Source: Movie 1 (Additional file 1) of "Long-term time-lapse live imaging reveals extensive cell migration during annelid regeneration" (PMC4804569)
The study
The authors develop a way to film adults of the small transparent freshwater annelid Pristina leidyi for days, by paralysing them with tetrodotoxin (a sodium channel blocker) and mounting them in agarose. They use it to study what happens to tissues and cells after amputation.

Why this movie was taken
It is a low-magnification, long-duration recording of one worm after its head was cut off (in this study, anterior cuts removed the first 4-7 segments). The worm is in a glass-bottom dish under agarose and culture water, filmed at a single focal plane with a colour camera on a stereomicroscope. There is no fluorescent marker or stain. Single panel; anterior is to the left. The red clock gives hours post-amputation (hpa), from 25 h to about 120.5 h. The caption states one image every 5 min; many frames in the file are duplicates. No scale bar; adults are about 200 µm in diameter.

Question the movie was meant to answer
How do the size and shape of the cut anterior end change over time after amputation, and is any change steady?

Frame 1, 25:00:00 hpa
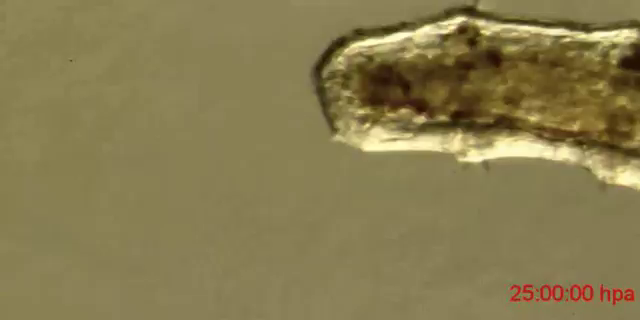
This stump is the front of a small annelid whose body is a tube within a tube: a pale wall of epidermis and muscle surrounds a fluid-filled coelom, with the gut running through it. The pigmented, granular core is the gut, probably coloured by its contents and by the chloragogen (storage) cells that coat it in related worms. Short spikes on the flank are probably chaetae, and a reddish streak beside the gut may be a blood vessel.

*Pristina* normally divides by fission, making new heads and tails as it does so, and it can also regrow a lost head. In earlier work, the wound closes, a blastema of proliferating cells builds up beneath the wound epidermis, and those cells then differentiate into brain, mouth and segments. Tetrodotoxin blocks the sodium channels behind nerve firing, so the worm is held still and lasting shape changes should mostly reflect tissue remodelling, although some contraction may persist.

At 25 h the wound looks sealed: the end is blunt with a continuous outline, and no gut protrudes. Only a thin pale cap separates the gut from the tip, so any blastema is still small. One focal plane without a label cannot show whether cells there are dividing.

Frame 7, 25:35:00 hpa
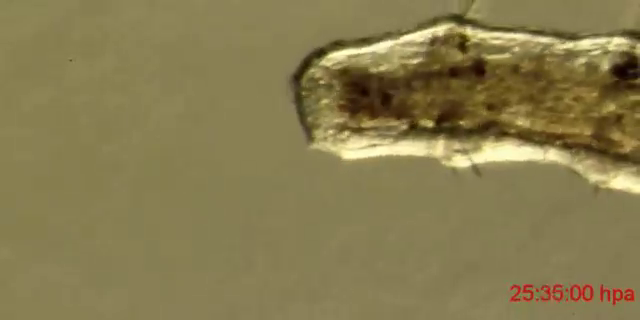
The stump is lengthening and slimming, which looks more like a hydrostatic body adjusting its shape than new tissue growing. The tip advances about twice as far as the flank chaetae behind it, so the worm drifts forward as a whole while the stretch between chaetae and tip lengthens by several percent. The front also becomes narrower. Most of the advance comes between about 25:10 and 25:25, then slows.

Because the coelomic fluid keeps a nearly constant volume, relaxing longitudinal muscle would make the body longer and thinner. Residual muscle tone, or settling against the agarose, is therefore the likely cause; a slight roll could contribute to the apparent narrowing.

Dark patches in the front of the gut also rearrange, perhaps through gut movement or the same stretching. The pale cap looks only slightly deeper, and its outline stays blunt and sealed. Half an hour is too short to credit this to blastema proliferation, so tip position alone is a poor measure of regeneration here.

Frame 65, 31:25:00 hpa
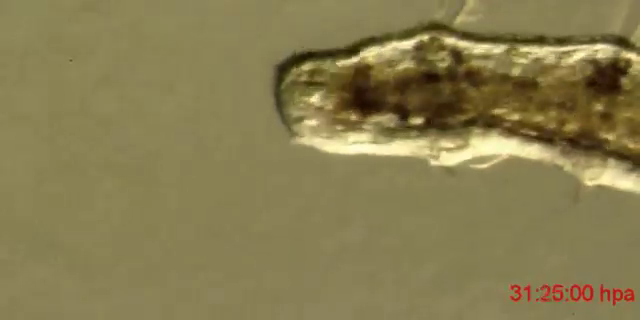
The tissue ahead of the gut is thickening a little, as expected if an early blastema is building, but the stump is not getting longer. Tip and flank landmarks slide forward together, fastest in the first hour and then slowly. The tip-to-landmark distance stays about the same, so the earlier stretch did not continue.

The pale cap deepens by roughly 15%, mostly by about 29:25, because the gut's front lags behind the advancing wall. Dark patches in the gut regroup at about that time, so gut retraction or shifting contents may account for part of it. Cells gathering beneath the wound epidermis, by division or migration, could account for the rest. In earlier work on this species, a blastema becomes visible between about 12 and 24 h after amputation [PMC3464666], so a small one here would be on schedule.

At 31:25 the dorsal wall dips just behind the tip. The wall was smooth a quarter of an hour earlier, so a brief contraction or slight roll explains this better than a blastema taking shape. The front ventral chaeta, which had been jutting out, appears to lie flat by about 29:25, perhaps swept back as the worm slides forward; the rear one still juts out.

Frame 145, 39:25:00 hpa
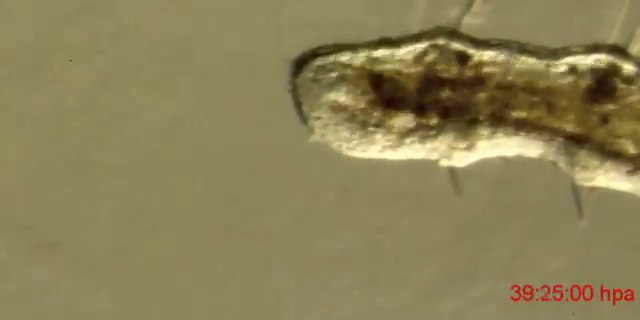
The stump stops sliding forward and slowly shortens, while pale tissue comes to fill more of its front. The tip and the front ventral chaeta draw back, but the rear chaeta holds or creeps slightly forward, so the front shortens by about 7% toward a fixed rear; the worm is not sliding backward as a whole. The front widens by only about 5%, and the body farther back does not thicken. Mild contraction of longitudinal muscle between the two chaetal rows would do this; blastema cells accumulating inside could add to the girth near the tip.

The dorsal dip is gone by about 31:50, half an hour after it appeared, so it was a passing change in wall shape. The rear chaeta projects farther from about 32:30 and the front one stands out again by 39:25, through their own muscles or a slight roll.

The granular pale region between gut and wall grows, especially beside the lower flank, and the cap ends about a fifth deeper. But dark gut material reaches forward again near 38 h before withdrawing, so cap depth partly tracks gut movement. Regeneration is plausible here, but there is no steady outgrowth yet.

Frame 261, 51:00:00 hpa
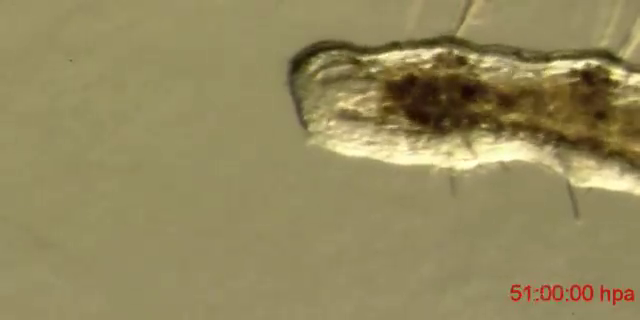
The stump appears to be reorganising inside before it grows outward. The pale tissue ahead of the pigmented gut deepens by roughly a quarter, steadily from about 41:25, mostly because the gut's dark front draws back. The tip itself retreats slightly until about 43:25, then recovers by 47:00-49:00, while the flank chaetae barely move, so net lengthening is negligible.

From about 45:10, pale streaks run lengthwise through the once-granular front, and by 47:00 a sharper boundary separates the gut from the lower body wall. This fits a blastema starting to organise into layers, as known from anterior regeneration in this species; the central streaks could be a forming foregut, or muscle or retracting gut coming into better focus. Nothing here identifies the cells.

A rounded dorsal lobe with a dip behind it appears by about 46:00 and persists to 51:00. A dip near 40:35, like the one at 31:25, was momentary; the lasting lobe may mark the regenerating front, though muscle tone or a slight roll remains possible.

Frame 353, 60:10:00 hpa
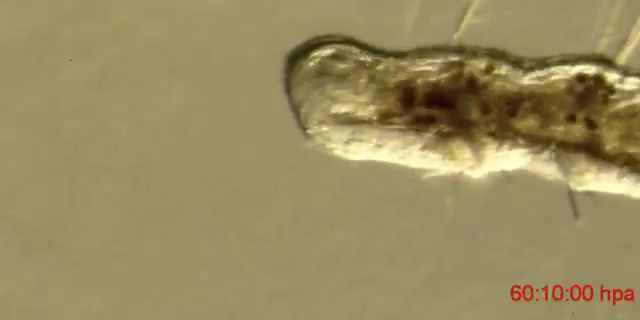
The regenerating tip now takes on a clearer shape, and this time the change lasts. The end holds still or recedes slightly until about 54:10. It then moves forward, mostly between 55:35 and 57:00, and gives back a little by 60:10. The rear flank chaeta stays put, so the front really did extend, though only by a percent or two. Such a brief step followed by a pause looks more like muscle or coelomic pressure reshaping the wall than steady growth.

The dorsal lobe swells outward and the dip behind it deepens over the same hours. Having persisted since 47:00, it is more likely a forming head bud, with blastema cells filling it from inside, than passing muscle tone.

A dark lengthwise line near the lower wall sharpens and reaches into the pale front, perhaps the edge of a foregut or other organising layer. Farther back, dark gut patches keep regrouping and end more scattered, so gut contents or the gut wall probably still move despite tetrodotoxin. The front chaeta fades, probably through tilting or focus.

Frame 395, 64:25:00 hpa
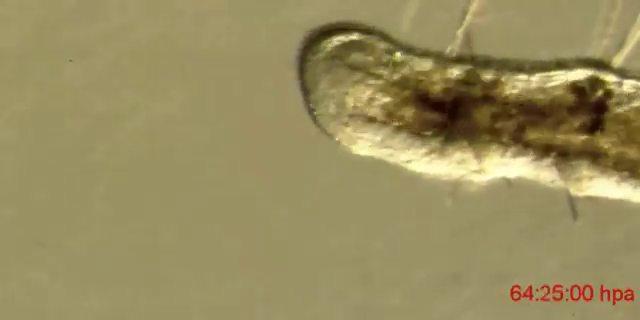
The front of the worm recoils twice, briefly at 60:25 and strongly at 64:25, and creeps forward in between, which looks more like muscular or mechanical events than regenerative growth. With the rear flank chaeta almost stationary, the tip pulls back by about 3% at 60:25 and recovers by about 61:25. It then creeps to about 2-3% beyond its starting point by 63:00. By 64:25 it pulls back by roughly three times that gain, and the lobe swings dorsally as the lower front becomes oblique. Tissue loss would not shorten an intact front this way so fast. Contraction of longitudinal muscle, stronger dorsally in the second recoil, is the likely cause; tetrodotoxin blocks nerve sodium channels but need not stop muscle contracting on its own. Slipping in the agarose, or a roll, could contribute, since a chaeta also comes into view on the upper flank.

The lobe keeps its rounded, continuous outline through the bend, which supports a persistent head bud. The pale cap becomes shallower as brown gut material spreads forward, and the lengthwise line I suggested might be a foregut edge largely disappears, so that reading is now weaker.

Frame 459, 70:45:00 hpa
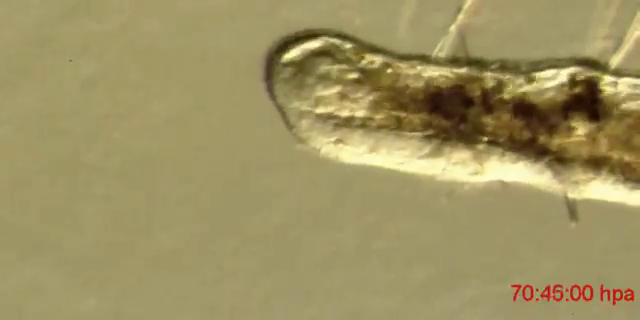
The front recovers from its recoil within an hour, recoils again, and recovers once more, so these shortenings are reversible contractions or bends and not tissue loss. With the rear flank chaeta nearly stationary, the tip springs forward by 65:25 and holds until about 67:35. By 68:10 it has pulled back almost as far as at 64:25, by about 6-7%, with the head again tilted dorsally, and then it re-extends over the next two hours. By 70:45 the stretch ahead of the chaeta is roughly 12% longer than at 64:25, probably somewhat beyond its pre-recoil length. Most of that is re-extension by relaxing muscle and coelomic pressure; a small remainder could be growth of the head bud.

The dorsal lobe survives these swings, though it flattens momentarily at 70:35, so muscle tone still modulates its shape.

The lengthwise line near the lower wall returns by 65:25 and is crisp by 70:45; its earlier loss was therefore probably bending or focus, and a lasting tissue boundary, perhaps a foregut edge, is plausible again. The pigmented gut front also draws back, leaving more pale, streaked tissue ahead of it, though its patches keep shifting.

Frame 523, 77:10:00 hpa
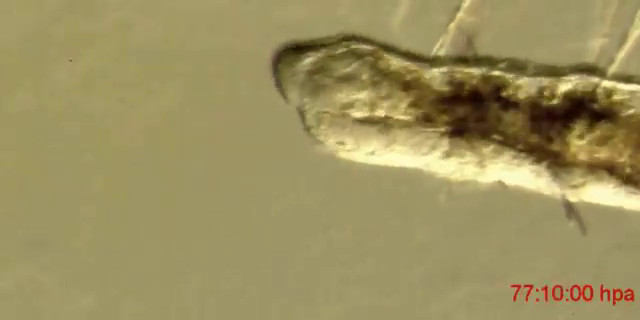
The regenerating end now divides into an upper lobe and a lower lip, as expected if a prostomium (the lobe in front of the mouth) and a mouth region are forming. A slight kink appears below the lobe by about 73:00 and persists, then sharpens into a distinct notch at 77:10, when the lobe also flattens and points forward and upward. The lobe had already flattened for a moment at 73:10 and rounded again within about 15 minutes, so this pointed outline is probably a passing effect of muscle or fluid pressure. The crisp lengthwise line ends just behind the notch, which strengthens the foregut reading. Nothing shows an open mouth, though, and a fold in the wall remains possible.

The tip creeps forward by about 2% of the stretch ahead of the rear chaeta until about 75:00, perhaps part growth and part relaxation. It then pulls back by roughly twice that, mostly after 76:10, while the base of the chaeta barely moves. Such a fast reversal implies contracting muscle, which probably also accentuates the notch. The chaeta itself projects farther by 71:45, perhaps through its own muscles or a slight roll. Head shaping therefore continues without steady lengthening.

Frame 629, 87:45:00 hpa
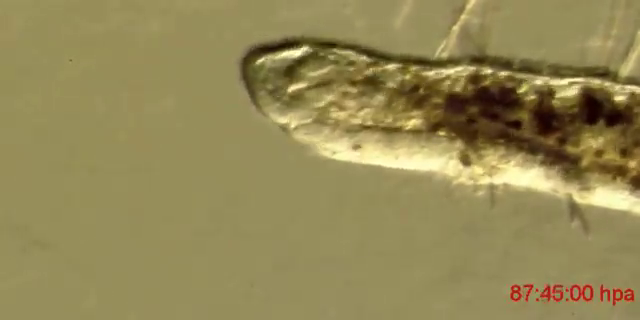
The regenerating head now lengthens more persistently and, for the first time, swells a knob from the tip of its upper lobe. The lobe rounds up again by about 77:25, so its flattened, pointed shape was passing. The tip advances by 79:00, falls back by about 80:35 and then moves forward on balance, but unsteadily, while the base of the rear chaeta barely shifts. The stretch ahead of it ends about 14% longer than in the contracted pose at 77:10, and nearly 10% beyond its maximum near 75:00. The front also slims slightly, so relaxing muscle and coelomic pressure probably contribute, and cell division is not visible.

A clear rounded knob bulges from the tip at 84:25 and again at 85:00, shrinks to a point by 85:25 and is gone by about 87 h. Growth could not inflate and deflate tissue this quickly, so coelomic fluid probably swells a thin, compliant wall. It could be the start of the proboscis that adult *P. leidyi* carry on the prostomium, or a passing blister.

The upper lobe overhangs the lower lip, strengthening the prostomium reading. By 82:35 a crease runs inward from the notch toward the lengthwise line, so a forming mouth and foregut are more likely than a passing fold, though no opening is seen. Clearer oblique bands inside the lobe could be muscle or other differentiating tissue. The chaeta that faded earlier probably reappears on the lower flank by 82:35.

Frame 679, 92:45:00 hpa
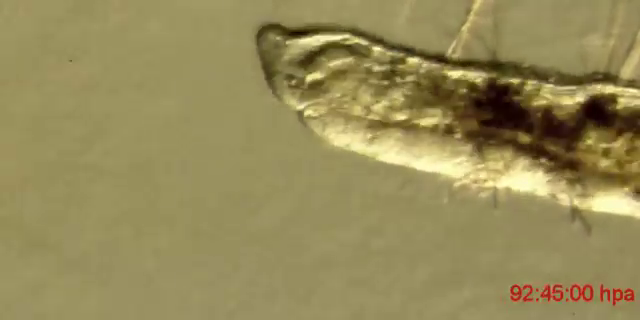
The new prostomium keeps inflating and deflating the knob at its tip, possibly the beginning of the proboscis that adult *P. leidyi* carry there. The knob stands out at about 89:10, is a blunt point again by 89:25, returns from 90:10 to 90:35 and has mostly subsided by 91:00. It is back at 91:50, and a small nub remains to 92:45. Because it swells repeatedly at the same place, as it did around 85 h, a compliant, fluid-filled tip is more likely than a single epidermal blister.

The head flexes ventrally for a moment at 91:50. The tip gains about 6% of the stretch ahead of the rear chaeta by 92:35, then recoils by roughly 11% within about 10 minutes. The lobe tilts dorsally, and the long dorsal bristles (probably hair chaetae) shift backward while the ventral ones hardly move, so dorsal longitudinal muscle probably contracted more strongly. The mouth-like notch persists and looks more sharply cut, strengthening that reading. Growth remains masked by muscle-driven length changes.

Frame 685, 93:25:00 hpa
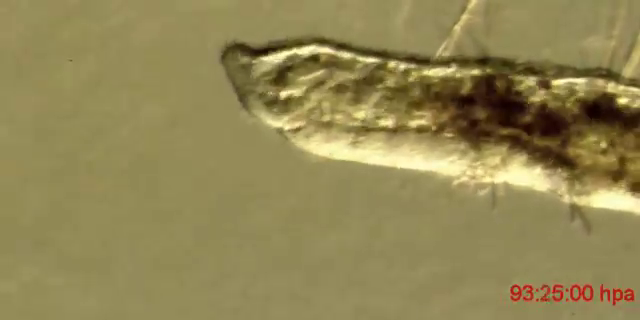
The front re-extends within about 25 minutes, so the recoil before 92:45 was a reversible contraction and not lost growth. The tip advances at every step to 93:10, then stops. The stretch ahead of the rear ventral chaeta ends about 10% longer, roughly cancelling the recoil. The head also swings back ventrally and the dorsal bristles slide forward while the ventral ones hardly move, which is the mirror image of the earlier bend. Relaxing dorsal longitudinal muscle, with coelomic pressure pushing the wall out, is the likely cause.

The small tip process survives this stretch: it is rounded, with a dip behind it at 93:10, and more pointed by 93:25. Its persistence makes a passing blister less likely and a compliant, budding proboscis more likely. The mouth-like notch moves forward but becomes shallower, so muscle tone sets much of its depth; the lengthwise line still runs to it. Pigmented gut material spreads forward, probably carried by the same extension.

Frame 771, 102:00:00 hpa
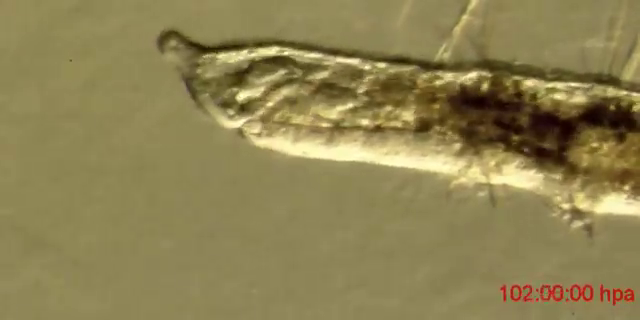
The regenerating head makes its longest advance so far, and the tip process is now a distinct structure. With the bases of the ventral chaetae almost stationary, the tip moves forward until 94:45, nearly pauses until 96:10 and again between 97:45 and 99:00, then gains more to 102:00. At 100:25 it pulls back by about 5% as the head flexes ventrally and the notch deepens, but it recovers within about 15 minutes, so ventral longitudinal muscle can contract briefly too. The stretch ahead of the rear chaeta ends about 19% longer. The body behind the head slims somewhat, so muscle relaxation and coelomic pressure contribute alongside probable growth.

The prostomium itself lengthens by about a third ahead of the mouth-like notch. Its clear tip protrudes by 96:10, and from about 97:00 it is a knob that often sits on a narrower neck, which makes a budding proboscis much more likely than a blister.

From 97:45 the notch is sharp again, with an oblique crease running inward and a small rounded lip behind it by 102:00. This fits a mouth leading into a pharynx, though no opening is visible. The bands inside the lobe are also crisper. They outline an oval body above the foregut, where the brain would lie, but pharyngeal wall or muscle remains possible.

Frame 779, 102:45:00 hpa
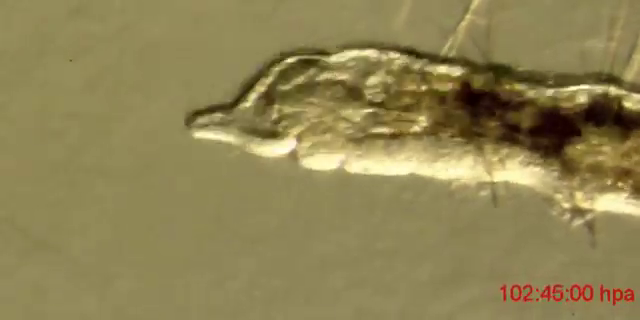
The regenerated front abruptly flexes ventrally, which suggests a strong contraction of ventral longitudinal muscle rather than any loss of growth. Until 102:35 the tip only edges forward and back. By 102:45 the head has swung down, the back arches and the body behind the mouth region is thicker. The ventral chaetae barely move, but the wall between them and the mouth-like notch shortens by roughly a fifth. The flex is much larger than the brief one at 100:25, and the strongest earlier recoils bent the head dorsally, so muscle on both sides probably works despite tetrodotoxin; a slight roll could contribute.

The prostomium keeps nearly its full length and now tapers into the proboscis-like process, so the head seems to bend as a unit behind a compliant tip. The notch cuts deeper, and a second groove behind it sets off a rounded lip. That groove could be a new segment border or simply buckling of the compressed wall. The oblique bands and lengthwise line become distorted, consistent with internal tissue being squeezed.

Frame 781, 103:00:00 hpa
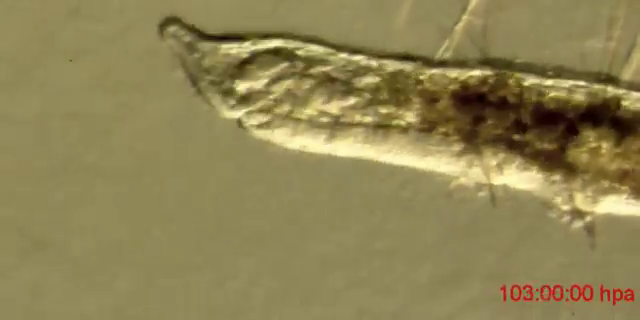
The worm reverses its ventral flex within 15 minutes, which confirms a transient contraction and points to relaxing ventral longitudinal muscle. The wall from the mouth-like notch to the nearly stationary ventral chaetae lengthens by nearly 30%, about cancelling its earlier shortening. The arched back flattens with little change in length along its contour, and the dorsal bristles stay put. Coelomic pressure probably helps push the slackened ventral side out as the body behind the mouth slims.

The prostomium swings up as a unit, with its knobbed, proboscis-like process now pointing dorsally. Some dorsal muscle contraction, or a slight roll, may contribute to that tilt.

The second groove vanishes as the wall stretches, so it was most likely buckling and not a new segment border. The mouth-like notch remains, though shallower. The oblique bands and the lengthwise line realign, the line again running toward the notch, as expected of lasting tissue layers that had only been squeezed; their identity remains uncertain.

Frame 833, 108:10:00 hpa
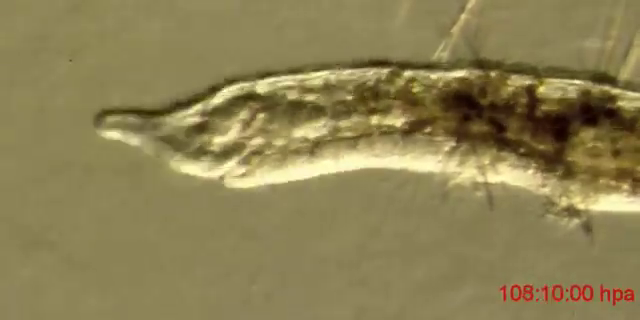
The regenerated head lengthens while it repeatedly flexes ventrally and springs back. The tip creeps forward to about 105:00. At 105:10 the head swings down, the back arches and the notch gapes, much as at 102:45, and by about 105:20 it has straightened again. The tip jumps back and forth for the next hour, then moves ahead from about 106:15. The head flexes again at 107:25, straightens by 107:35 and is bent once more at 108:10. These repeats fit ventral longitudinal muscle contracting and relaxing in turn, with dorsal muscle yielding; they do not look like one slow bend.

Against the nearly still ventral chaetae, the path from tip to chaetae grows by about 10%, most of it between 105:35 and 107:45. From the mouth-like notch forward, the prostomium lengthens by roughly a tenth. Its knob-tipped stub becomes a slender process, about twice as long by 108:10, as expected of a growing proboscis, although fluid pressure may help stretch it. The notch ends as a deep cleft under an overhanging lip with an inward crease, supporting a mouth and pharynx.

By 104:35-106:35, fairly regular cross-marks appear along the lengthwise line, possibly forming segment boundaries or wall folds. My foregut-edge reading should therefore stay open: the line may border both the foregut above and the ventral nerve cord or body wall below.

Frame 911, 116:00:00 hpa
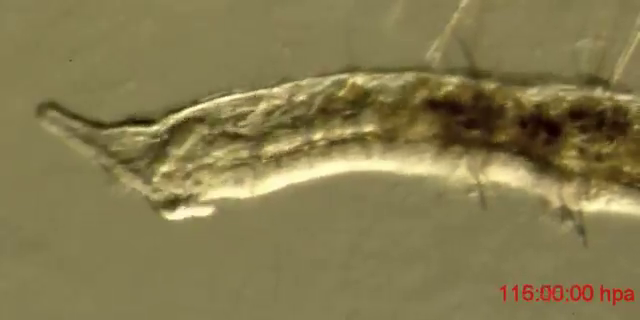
The mouth probably opens during this interval, while the new head makes a long advance. The head has swung dorsally again by about 108:20, so the bend at 108:10 was another passing flex. The tip gains little until 110:25, then pulls back by about 7% with a ventral flex at 110:35. The process is shortened and hooked at 110:50, as muscle would do, and recovers within the hour. The tip then advances by 112:10 and surges at 113:50 as the head flexes ventrally. It falls straight back by 114:00 with the process pointing dorsally, and moves ahead for good only from about 115:00. Growth is therefore still stepwise and heavily overlaid by muscle. Against the nearly fixed ventral chaetae, the path to the tip ends about 13% longer. Muscle relaxation probably adds to growth, as the front also slims.

From about 112:10 a dark gap separates the prostomium from a protruding lower lip, and a curved band runs inward from it, now much more like a mouth leading into a pharynx. By 116:00 the lip is folded back as a thin flap, perhaps through muscle or partial pharynx eversion; loosened epidermis is possible.

Cross-marks along the ventral wall persist through several postures, making forming segments or ganglia somewhat likelier than folds.

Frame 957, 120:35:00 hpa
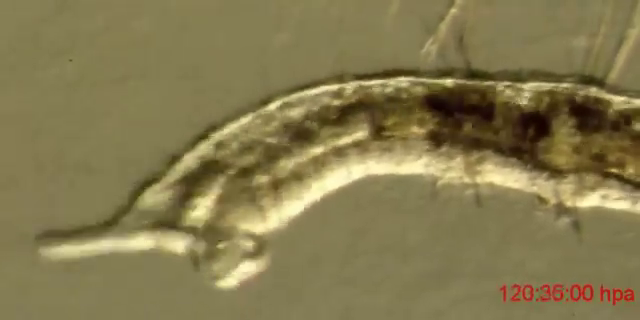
The regenerated foregut now appears to move in and out of the mouth repeatedly, so it is probably already a muscular pharynx. The flap seen at 116:00 swells into a cup-like protrusion by about 116:50. It shrinks at 117:00, swells again by 117:10, shrinks at 117:35, is large at 118:10 and small again by 118:25. At 119:00 it is gone, leaving a clean slit behind the prostomium; it returns within 10 minutes and becomes a larger, rounder bulb from 119:25 to the end. Such cycles favour pharynx eversion, as in feeding by related worms, and make my loosened-epidermis alternative unlikely. Rising coelomic pressure could also push the foregut out, but the head is most strongly flexed at 119:00, just when nothing protrudes, so squeezing alone does not explain it. Nothing shows feeding.

The head flexes ventrally at 119:00, recovers part-way, and flexes again at 119:45 and 120:35 with the bulb still out. The slender process now reaches the edge of the view whenever the head straightens, and along its curve the new head ends about 4% longer, so elongation continues although bending hides it.

The oblique oval body behind the prostomium may be the brain, not part of the pharynx. A pale tube ends sharply where pigmented gut begins, strengthening the foregut reading of the lengthwise line. Overall, new head structures accumulated over days, while muscle made length and posture change in jumps.

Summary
A headless *Pristina* rebuilds its head inside a fluid-filled, muscular body, so new tissue and changing muscle tone shape the stump together. At 25 h the wound already looks sealed, with only a thin pale cap ahead of the gut. By 51 h that pale region is much deeper, largely because pigmented gut has drawn back, and a rounded dorsal lobe has appeared. In earlier work, a proliferating blastema supplies new head tissue [PMC3464666]; this unlabelled movie cannot show division. From 77 h a notch separates a likely prostomium from a lower lip, and the front lengthens more persistently from about 80 h. A knob first swells at the tip at 84:25, comes and goes until about 92 h, sits on a neck by 97 h and is a long, slender, probable proboscis by 120 h. A mouth probably opens by 112 h, and from 116 h a probable pharynx protrudes and withdraws repeatedly. Sudden recoils and bends, such as the 102:45 flex reversed by 103:00, point to working muscle.

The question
The movie answers this partly. The cut end changes from a blunt stump (25 h) to a lobed front (51 h), a longer, tapering head bud (87:45), and a head with a slender process and mouth region (120:35). From 51 to 120:35 h, the path from the rear ventral chaetae to the tip roughly doubles, with the process contributing much of this; the body behind the head also slims.

Change is not steady. The front shortens by about 7% between 31 and 39 h and gains only about 10% between 51 and 79 h. Taking its length at 51 h as 100%, it then lengthens by about 1% per hour to 88 h, 2.3% per hour to 102 h and 3% per hour to 116 h. On top of this acceleration come abrupt retreats of 3-11%. None was seen between 32 and 60 h; they begin at 60:25 and 64:25 and become frequent after about 105 h. New structures accumulate more consistently than length does. Muscle tone, bending and a single focal plane prevent a clean growth rate.

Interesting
Recoils become commoner as the head forms. They are reversed within minutes to two hours, in both dorsal and ventral directions. New muscle or nerve may be coming into use, muscle may contract by itself despite tetrodotoxin, or the toxin may be losing its effect over five days. I am fairly sure contraction occurs, but not of its source; refreshing the toxin, calcium imaging and filming an uncut worm for as long would separate these.

The probable pharynx moves soon after it forms. The cup-like protrusion swells and shrinks several times from about 116:50, is gone at 119:00 and is back by 119:10, suggesting that its muscle works within five days of amputation. I am moderately sure; high-resolution imaging, phalloidin staining and feeding tests after toxin washout would check this.

Pigmented gut withdraws before the main outgrowth. Pale tissue deepens by 51 h with little lengthening, and a second worm filmed at higher magnification in the same study shows the same order. Old gut might be remodelled into foregut, lose pigment, or simply retract. I am sure of the overall shift but unsure of its cause; gut lineage labelling, EdU and foregut markers could separate these.

The tip process inflates and deflates before it lasts. It is probably hollow: the process of that second worm contains a clear cavity by 112 h. Fluid pressure may thus help shape the proboscis; puncturing the coelom or relaxing muscle would test this.

